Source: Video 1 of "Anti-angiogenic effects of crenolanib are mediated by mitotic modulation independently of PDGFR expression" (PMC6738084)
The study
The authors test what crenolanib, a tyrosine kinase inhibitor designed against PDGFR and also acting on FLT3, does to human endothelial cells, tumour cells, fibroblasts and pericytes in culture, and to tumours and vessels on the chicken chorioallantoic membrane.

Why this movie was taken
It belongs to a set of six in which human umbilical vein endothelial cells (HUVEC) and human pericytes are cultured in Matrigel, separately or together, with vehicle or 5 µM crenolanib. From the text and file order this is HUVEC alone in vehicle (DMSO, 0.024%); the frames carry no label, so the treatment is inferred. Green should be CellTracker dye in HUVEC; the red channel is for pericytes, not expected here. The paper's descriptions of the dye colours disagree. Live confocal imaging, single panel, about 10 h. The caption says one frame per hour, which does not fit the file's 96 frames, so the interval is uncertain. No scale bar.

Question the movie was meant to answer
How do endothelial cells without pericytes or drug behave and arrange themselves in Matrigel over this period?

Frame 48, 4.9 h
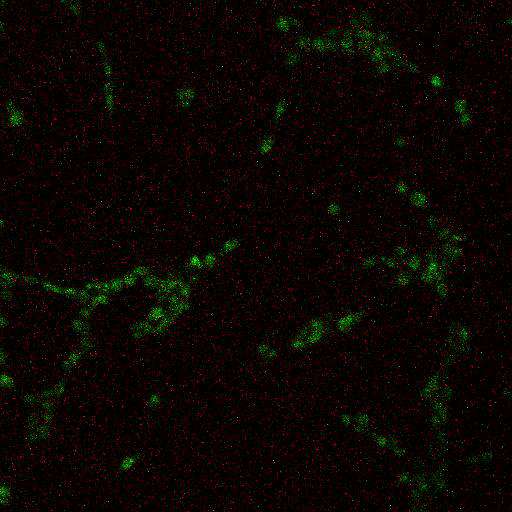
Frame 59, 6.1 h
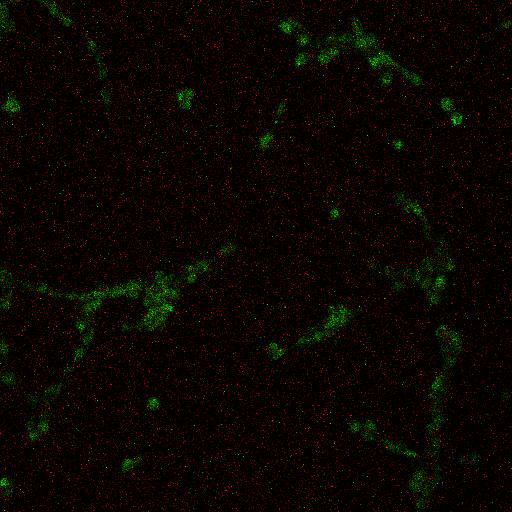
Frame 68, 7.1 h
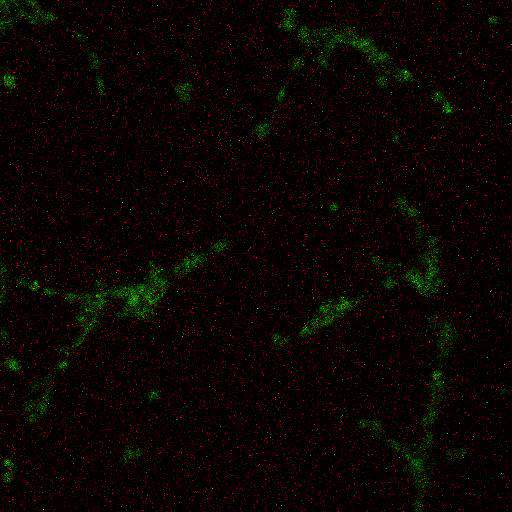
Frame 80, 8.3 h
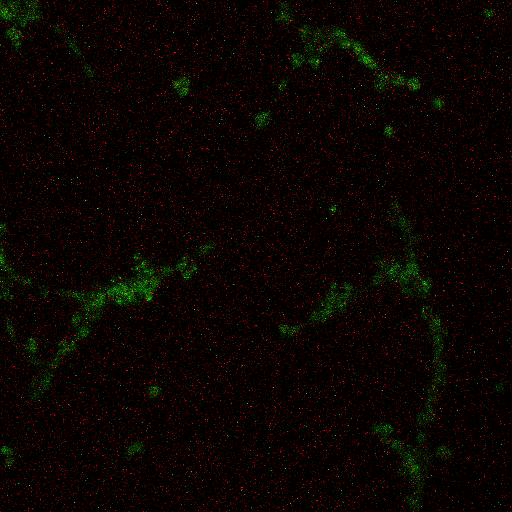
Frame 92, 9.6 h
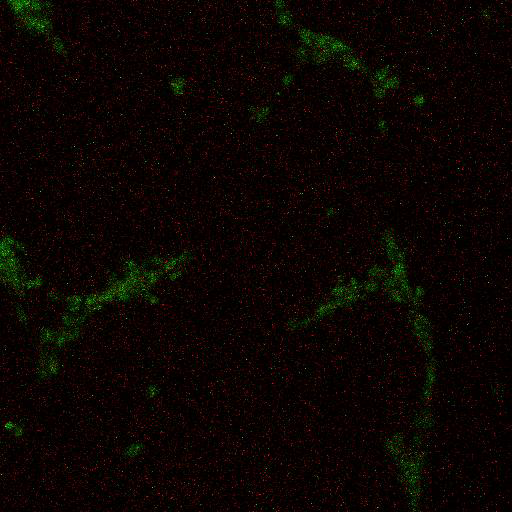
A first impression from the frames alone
A compact, unspread pair travels to the corner cluster, faster in the second half, with no visible protrusion. Seen: this group stays round and compact and creeps slowly toward the top of the field until about 6 h. By eye it then moves roughly three to four times faster until it merges with the corner cluster at about 8.3 h. The clover-leaf trio and the lone cell below the centre move much less over the same hours, so shared drift does not explain it. No process links the pair to the cluster. Established: contractile endothelial groups can deform basement-membrane gel over several cell diameters. Inference: the pair may be a passenger hauled by gel that the cluster is drawing in, or may be pulled by a tether too thin or too far out of focus to see. Either would give a pull that strengthens as the gap closes. Crawling up a short-range chemical gradient is the main alternative. This suggests cells can be recruited without spreading, a route different from the reach-and-pull events in the notes.

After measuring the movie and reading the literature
Cell pair speeds up before joining a cluster
One small group of blood-vessel lining cells crept toward a larger clump, sped up about threefold at roughly 6.5 hours and joined it, but it was not featureless: an extension pointed ahead of it beforehand and a tail followed it later.

What cannot be tested comes first. The movie has no gel marker, no membrane dye and no replicate, so the cause of this event is untested; all claims rest on one pair and one merger.

Human endothelial cells on soft Matrigel gather into cords. The first reader picked a compact pair at the left edge that approached the upper-left cluster, sped up and merged, apparently without protrusion, and proposed a passenger carried by gel or by an unseen tether.

The motion is real. After subtracting four isolated groups, the pair rises at 0.76 px per frame before frame 58 and 3.44 in frames 62-80, nearly threefold over the twelve frames just before. The break stays at frame 61-62 against each reference alone, and none of the four shows one. A small field-wide jog near the break was subtracted. Speed rises to a plateau; it does not keep climbing to contact.

The absence of protrusion is wrong. In averages that follow the pair, its farthest part points along the coming path in 7 of 7 windows from frame 36 to 66, then behind in the fast run; single frames show it too. Elongation itself is not special, since a slow group near the bottom is equally elongated. The extension may be the second, dimmer cell stretched forward. No bridge is detected: forward signal fades within 22-30 px while the cluster lies 50-75 px off, though a thin thread would be missed.

Other structures behave alike. A strand joining the same cluster speeds up late, and a second compact group speeds up before reaching another strand, more gradually. These fit either crawling or local gel pull. Against crawling, the forward tip disappears just as speed peaks. I favour active motility with some pull at about 60%; published modelling notes that chemical and mechanical attraction look the same.

Fast tracks number 2 of 131 here, 0 of 66 with drug, and more in co-cultures, not checked singly.

The paper says control HUVEC align into cords and plots end-point network length; Supplementary Fig 3 could not be displayed. HUVEC drawing in Matrigel while networks form is published, as is endothelial extension and migration toward neighbours before contact. The unusual claim, recruitment without spreading, fails. One clean track of a familiar event remains.

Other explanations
1) Passive haul by contracting gel (about 20%). For: no bridge is seen; HUVEC are known to draw in Matrigel (PMC6327038); two other structures also speed up on approach; the forward tip is lost in the fast phase. Against: consistent forward pointing before the speed-up. The strand's tip moved only 0.6-1.6 px/frame while the pair moved 2-4, but the strand is attached and lies in another direction, so this is weak.
2) Invisible or out-of-focus tether (about 12%). For: step change and trailing tail. Against: forward signal at background beyond about 30 px in maximum projections. A thin dye-poor thread would be missed; the measurement was not shown able to find one.
3) Chemotaxis alone (about 5%; otherwise part of the main guess). Chemical and mechanical models give the same movement (PMC2528254).
4) Drift, stage or splice artefact (<3%): 4 of 4 references lack the break. A field-wide jog of about 3 px near frames 61-63, close to the break, is present and was subtracted.
5) Uneven frame intervals would change all groups together.

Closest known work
Nearest: PMC6327038 (opened). HUVEC on Matrigel with embedded beads and time-lapse; cells deform and draw in gel as networks assemble, and crosslinking stops it. Same cells and gel; in the passages read there is no speed-versus-time track of one joining group.
PMC10797481 (opened): endothelial cells on deformable synthetic fibres extend and migrate toward each other before contact. Same behaviour, different matrix.
PMC2528254 (opened): model; mechanical and chemical attraction give the same movement.
PMC6478854 (abstract only): macrophages move toward contracting fibroblasts in collagen.
Left as new: only the step-like timing of one pair's speed-up before contact.

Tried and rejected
First tracking pass had bad reference seeds, redone. Cluster-edge distances in a check are unreliable after frame 72. An apparent signal excess along the pair-cluster line did not survive the distance profile. Shape values for frames 74-80 in a check include the cluster and were dropped. Aspect ratio alone was rejected as evidence of polarity because the bottom group is as elongated. Comparison with the drug movie is too small to use.

